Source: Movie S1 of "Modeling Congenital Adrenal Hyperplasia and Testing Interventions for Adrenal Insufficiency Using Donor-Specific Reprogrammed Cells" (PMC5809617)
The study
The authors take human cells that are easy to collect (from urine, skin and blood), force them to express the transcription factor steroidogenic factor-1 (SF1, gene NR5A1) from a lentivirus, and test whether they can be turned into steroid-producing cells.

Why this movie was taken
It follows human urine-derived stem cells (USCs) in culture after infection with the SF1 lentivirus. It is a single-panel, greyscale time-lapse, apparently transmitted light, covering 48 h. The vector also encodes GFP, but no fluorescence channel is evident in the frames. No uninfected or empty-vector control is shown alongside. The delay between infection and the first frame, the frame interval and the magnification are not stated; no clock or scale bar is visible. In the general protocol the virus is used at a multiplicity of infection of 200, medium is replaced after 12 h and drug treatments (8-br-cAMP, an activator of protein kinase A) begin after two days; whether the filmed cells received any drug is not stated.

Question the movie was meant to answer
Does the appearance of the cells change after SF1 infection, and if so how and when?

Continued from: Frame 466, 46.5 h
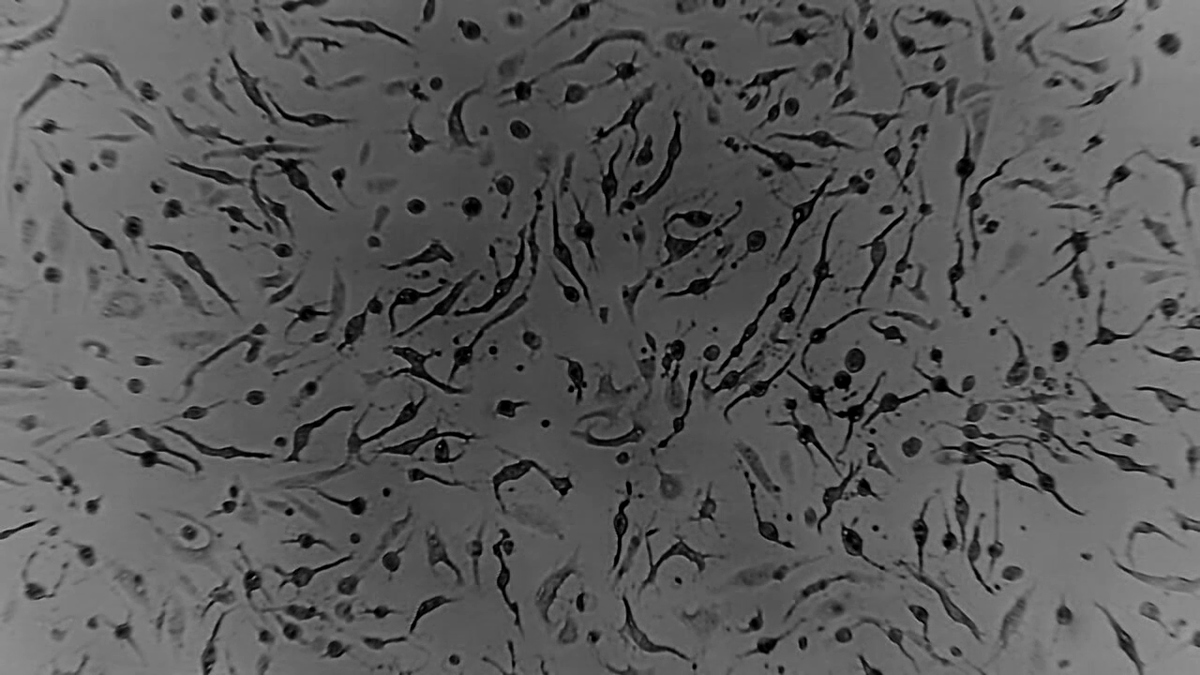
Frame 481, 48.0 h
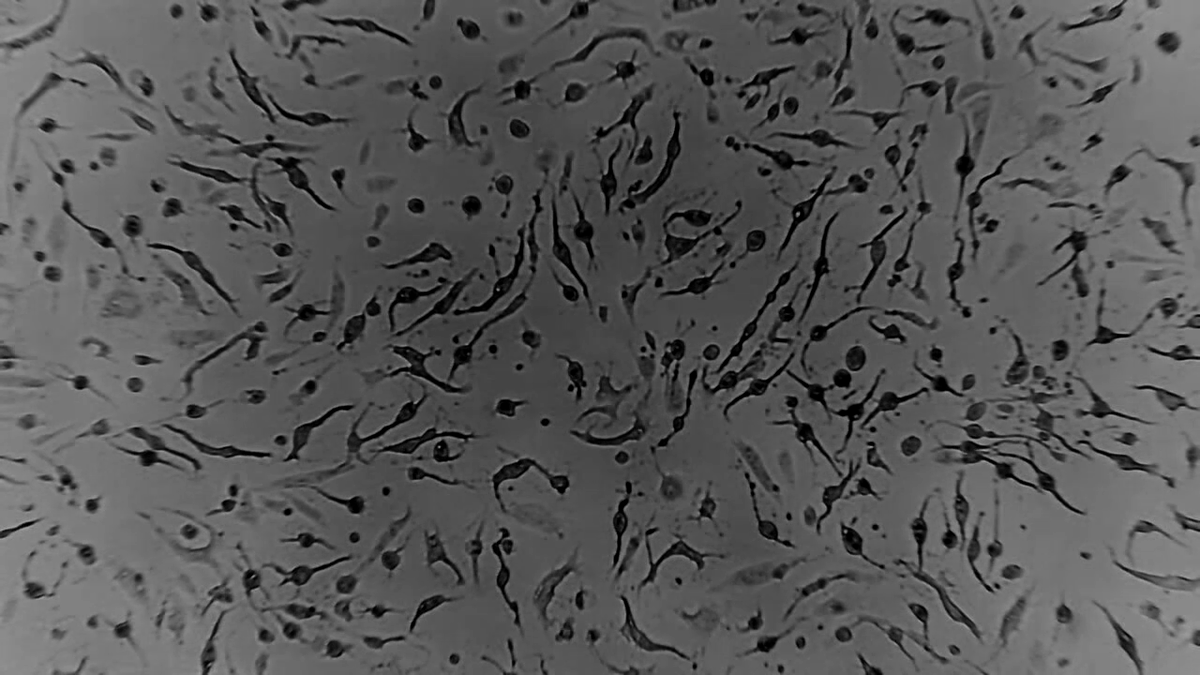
The culture ends the movie still changing slowly: over this last 1.5 h most cells keep their shape and none clearly respreads or divides, but contraction has not stopped. Near the bottom centre, a pale rounded cell beside a dark, striped one turns into a dark, shrunken body by about 47.2 h and is lobed by 48.0 h, more like a dying cell than one reshaping. At lower left, the old crescent is now a dense base with its loop reduced to a row of beads, probably a remnant of its spread edge that broke up in place. A nearby cell keeps the bright area around its compact body, perhaps a vacuole or a retracted interior. The two long-rounded cells left of centre are still single after at least 39 h and 33 h. Such stillness can mean tension balanced by anchors, but cells that died while attached could look the same.

Over 48 h, appearance did change, gradually and unevenly, from mostly flat spindles to many narrow, tailed or round cells, without obvious mass loss. That fits SF1-driven cytoskeletal remodelling, but viral stress is not excluded. No epithelial sheet formed, and steroidogenic identity would need gene-expression and hormone measurements.

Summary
Urine-derived stem cells keep a spindle shape by balancing cytoskeletal tension against adhesions to the dish. After lentiviral delivery, SF1 must be transcribed and translated before it can alter gene expression and, indirectly, this balance. At 0 h most cells were flat and spread, with a few already compact. Cells shifted and several compact ones flattened in the first 1–1.5 h, then the culture slowed sharply. By 4.2–9.0 h, scattered cells had become hooked or branched, and one partly respread. The densely contracted area stayed near 2–3% of the field until about 15–18 h, then rose to about 9% at 48.0 h, fastest around 26–34 h; compact round bodies increased only after about 30 h, from roughly 35 to 90. Cells changed one at a time, at a steady overall pace without real pauses, probably as adhesions failed locally rather than through a signal passing between neighbours. Actomyosin pulling could explain this, but loss of stress fibres could also leave thin arms as the edge collapses. A few cells collapsed within about 18 min into dense, lobed bodies, which suggests some death. I saw no clear division, obvious mass detachment or epithelial sheet.

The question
The movie answers partly. Appearance clearly changes: compare the mostly flat spindles at 0 h with the compact, tailed and round cells at 48.0 h. The 9.0 h frame shows scattered early remodelling, 21.0 h its spread to several regions, and 32.7 h wide recruitment. The timing is gradual and asynchronous, with the strongest population shift after about 21 h. Cause is not answered: without an empty-vector control or visible GFP, SF1 action cannot be separated from viral stress, and possible drug treatment is unstated. In another human mesenchymal cell, lentiviral SF1 raised steroid genes without changing shape at 48 h compared with GFP (PMC11445051), so this shape change should not be assumed to be SF1's. Times count from the first frame, not infection. Shape cannot show steroidogenic identity.

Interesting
1. *Movement stops before remodelling peaks.* Cells rearrange most in the first 1–1.5 h, and the field at 9.0 h resembles that at 17.7 h far more than that at 0.3 h. Migration seems to shut down many hours before retraction becomes general. Fairly sure; test by tracking SF1- and empty-vector cells, with focal-adhesion imaging.

2. *Thin, sometimes beaded processes outlast the spread edge.* Tailed cells, and the loop at lower left that persists from about 12 h and ends as beads, could reflect stress-fibre loss, as when cAMP–PKA lowers Rho activity in other cells, or degeneration. The shapes are clear, the mechanism a guess. Test with actin and microtubule stains, RhoA activity assays, and PKA, ROCK or myosin inhibitors.

3. *Rounding without visible division.* Two cells left of centre stay single and fixed in place for at least 39 and 33 h. Urine-derived stem cells can double in about 45 h (PMC8624597), so a field of several hundred cells with no clear division suggests that proliferation is also low, though images 18 min apart could miss some. Arrest, stress or attached dead cells remain possible. Test with phospho-histone H3, EdU, caspase and viability dyes, alongside GFP.

